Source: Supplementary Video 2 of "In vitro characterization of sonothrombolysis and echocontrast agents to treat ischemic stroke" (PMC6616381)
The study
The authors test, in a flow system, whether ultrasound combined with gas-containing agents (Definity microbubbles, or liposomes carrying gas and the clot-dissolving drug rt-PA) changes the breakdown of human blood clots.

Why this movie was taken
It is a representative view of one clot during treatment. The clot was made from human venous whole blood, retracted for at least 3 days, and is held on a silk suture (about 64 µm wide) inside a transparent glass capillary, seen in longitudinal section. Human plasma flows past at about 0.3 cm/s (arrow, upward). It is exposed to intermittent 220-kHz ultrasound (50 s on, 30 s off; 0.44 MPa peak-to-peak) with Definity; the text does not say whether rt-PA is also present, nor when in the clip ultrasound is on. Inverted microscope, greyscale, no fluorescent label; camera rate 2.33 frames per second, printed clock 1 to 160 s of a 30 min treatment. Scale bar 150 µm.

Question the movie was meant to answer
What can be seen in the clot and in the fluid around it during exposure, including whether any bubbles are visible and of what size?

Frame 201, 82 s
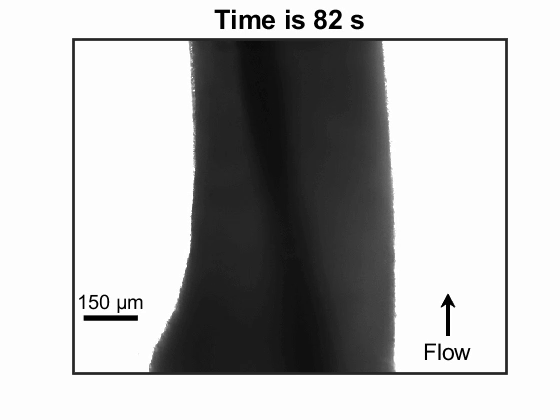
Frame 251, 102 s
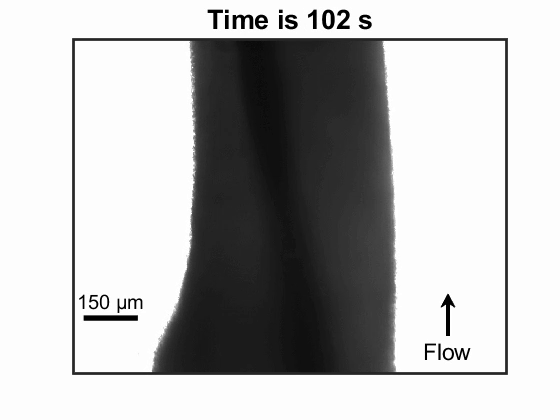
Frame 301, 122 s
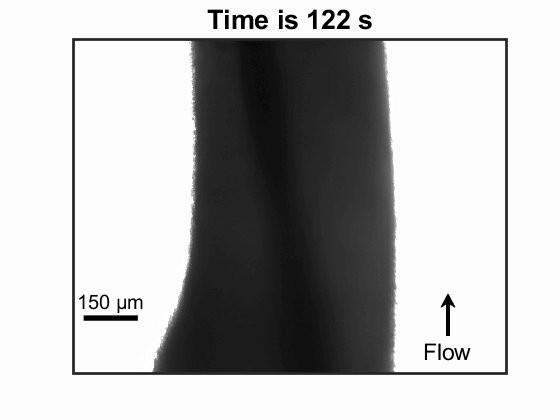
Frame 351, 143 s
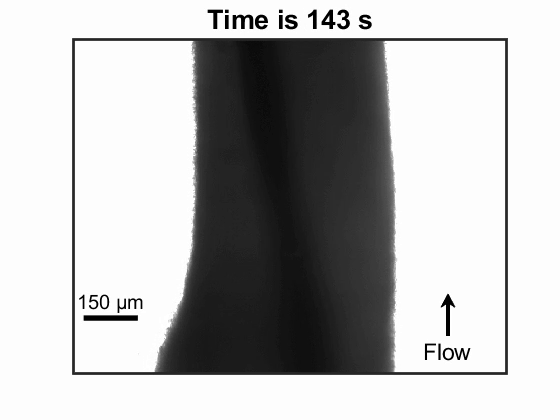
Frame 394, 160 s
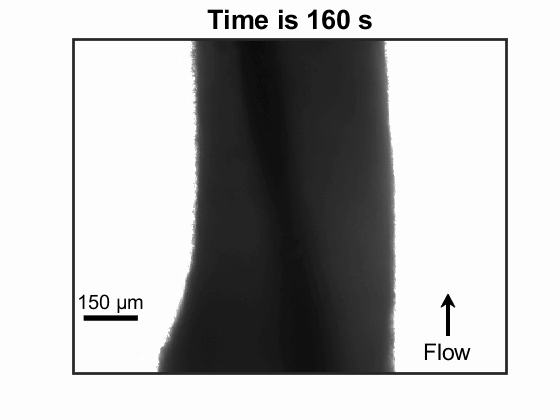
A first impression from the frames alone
The clot surface becomes agitated before it loses width, and the lag differs by region. Seen in frames: the bulge edge changes from frame to frame for about 10-15 s before it starts to retreat at about 86 s. The straight margin shimmers for about 40 s before it clearly moves in. Established knowledge: fibrin must be cut at many points before cells come free. Inference: the shimmer may report a partly cut, mechanically soft surface layer, making edge fluctuation an earlier readout of lysis than clot width, the more usual measure. The longer lag on the straight part suggests denser fibrin or weaker drag there, rather than absent loosening.

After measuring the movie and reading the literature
Clot edge flickers before its larger retreat
In one filmed blood clot the left surface begins to flicker at cell scale tens of seconds before its main inward retreat, but a small smooth inward shift comes even earlier, so whether flicker is "first" depends on how much movement counts as shrinking.

What cannot be settled comes first. This is one clot with no control clip; whether plasma-only clots shimmer is unknown, and nothing measures fibrin, plasmin or stiffness. And "before it loses width" fails for small losses: the left edge is already 1.4 µm inward before shimmer in 12 of 12 blocks along the margin, and width is already down by that amount in 6 of the 11 that reach it. Part of this early movement is the clot shifting sideways.

The shimmer itself is real. The left margin is almost still for 65 s; then frame-to-frame edge movement rises about tenfold, starting between 67 and 85 s in 12 of 12 blocks. Static edges show no such rise, and blurring, drifting or coarsely quantising the quiet frames does not reproduce it. The texture is cell-sized, independent beyond 14-22 µm, and renewed within 0.43 s. Small tags stick out and are then gone. Loosely held red cells wagging, leaving or sliding past would look like this; the film cannot separate these.

The larger retreat does follow. Shimmer precedes a 7 µm inward move in 12 of 12 left blocks at each of three grey levels, with median lags of 35-52 s, and precedes extra retreat over the early trend in every block that reaches it (9, 10 and 8). The lag length is partly set by comparing a sensitive jitter test with a fixed distance. Bulge width loss steepens at 85 s, as the reader said; the straight part first widens by about 3.6 µm, then narrows. The right margin shimmers in 11 of 12 blocks at the middle level but has no net retreat, and 10 of 12 end outward. Onset predicts where retreat comes first at one grey level (rho 0.74) and not at two others.

The best reading is ordinary surface lysis with erosion. The bulge's loss, near 2.8% per minute, resembles the arm with rt-PA, Definity and ultrasound, not the arm without rt-PA (inferred). Ultrasound shaking is less likely: jitter shows no step near 130 s, if the cycle began at clock zero (phase undocumented). Partly cut, soft fibrin remains untested, and denser fibrin on the straight part is not required.

The source paper uses the video only to report absence of large bubbles; Figs 4-7 show no clot time course or margin motion. The nearest opened paper, from the same group, fits width loss with a sigmoid and cites a corrosion-erosion view; another describes a model of flow tearing bonded particles away. What is left as new is margin fluctuation measured apart from width, in a single clot.

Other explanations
1. Focus drift, encoding or resampling, ~5% for the jitter. FOR: keyframe-like blips at 73.8 and 146.6 s, fringe width changes, right-margin shimmer depends on grey level (1 vs 11-12 of 12 blocks). AGAINST: quiet static edges, simulations 0.04-0.07 vs 0.57 px, gradual onset, bulge onset before the keyframe.
2. Direct ultrasound or streaming shaking, ~10%. FOR: body-position slope changes near 47-50, 77-88 and 117-130 s, close to a 50/30 s cycle started at clock 0 (phase undocumented, inference). AGAINST, if that phase holds: jitter 0.559 before and 0.582 after 130 s, and already rising at 69 s.
3. Upstream cells or debris sliding along the surface, ~15%. FOR: memoryless jitter, upstream bulge shimmers first, right margin shimmers without retreating. AGAINST: the left dark core also recedes. Not separable at this frame rate.
4. Lag mainly a matter of definition (compatible with 1-3 and the main reading). FOR: order reverses at 0.5-1 px; fixed 2.5 px distance takes time; width grows in the straight part. AGAINST: detrended extra retreat also follows shimmer in every block that reaches it, at all three levels.

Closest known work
Nearest opened: PMC4477081 (passages), same laboratory and 2.33 Hz imaging. Width loss is fitted by a sigmoid, so a slow start before width loss is already built in; cites Bajd & Sersa 2012 on thrombolysis as corrosion-erosion by optical microscopy (seen only as a reference). Left as new: margin fluctuation measured separately from width, in one clot.
PMC5435301 (passages): same assay; porous outer clot layer, debris disturbs edge detection; no edge-fluctuation readout in the passages read.
PMC4707866 (passages): describes the Bajd & Sersa 2013 model (spheres on elastic bonds torn off by flow; original PMC3870808 not open); same proposed mechanism, no precursor measurement described.
PMC5547096, PMC5467299 (passages): external lysis as a front; no optical flutter in the passages read.
PMC10830469 (passages): pore expansion in internal lysis; not external lysis.
PMC5542647 (not opened; title and opening only): laser-speckle fluctuation as a stiffness readout during clotting; same idea, different optics and process.

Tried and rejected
TESTS NEEDED BUT NOT POSSIBLE: plasma-only, rt-PA-only, Definity+US clips; plasmin inhibitor; labelled fibrin; repeat clots; documented ultrasound timing; faster frames.
TESTS THAT CAME OUT AGAINST: order at 0.5 and 1 px cut-offs; right margin shimmer without retreat; local prediction at levels 150 and 200.
WITHDRAWN: my first statement that onset does not predict retreat (level 150 only) is too broad, since level 100 gives rho 0.74.
REJECTED: encoding, blur or drift as source of the jitter; whole-margin vibration, 2-10% coherent; step at the presumed 130 s switch.
LIMITED: interior tracking is sub-pixel and differs by height; right-edge rows above ~343 fail and were excluded in checks (a check's lowest-block width time was affected); debris count uninformative; one script failed on syntax.

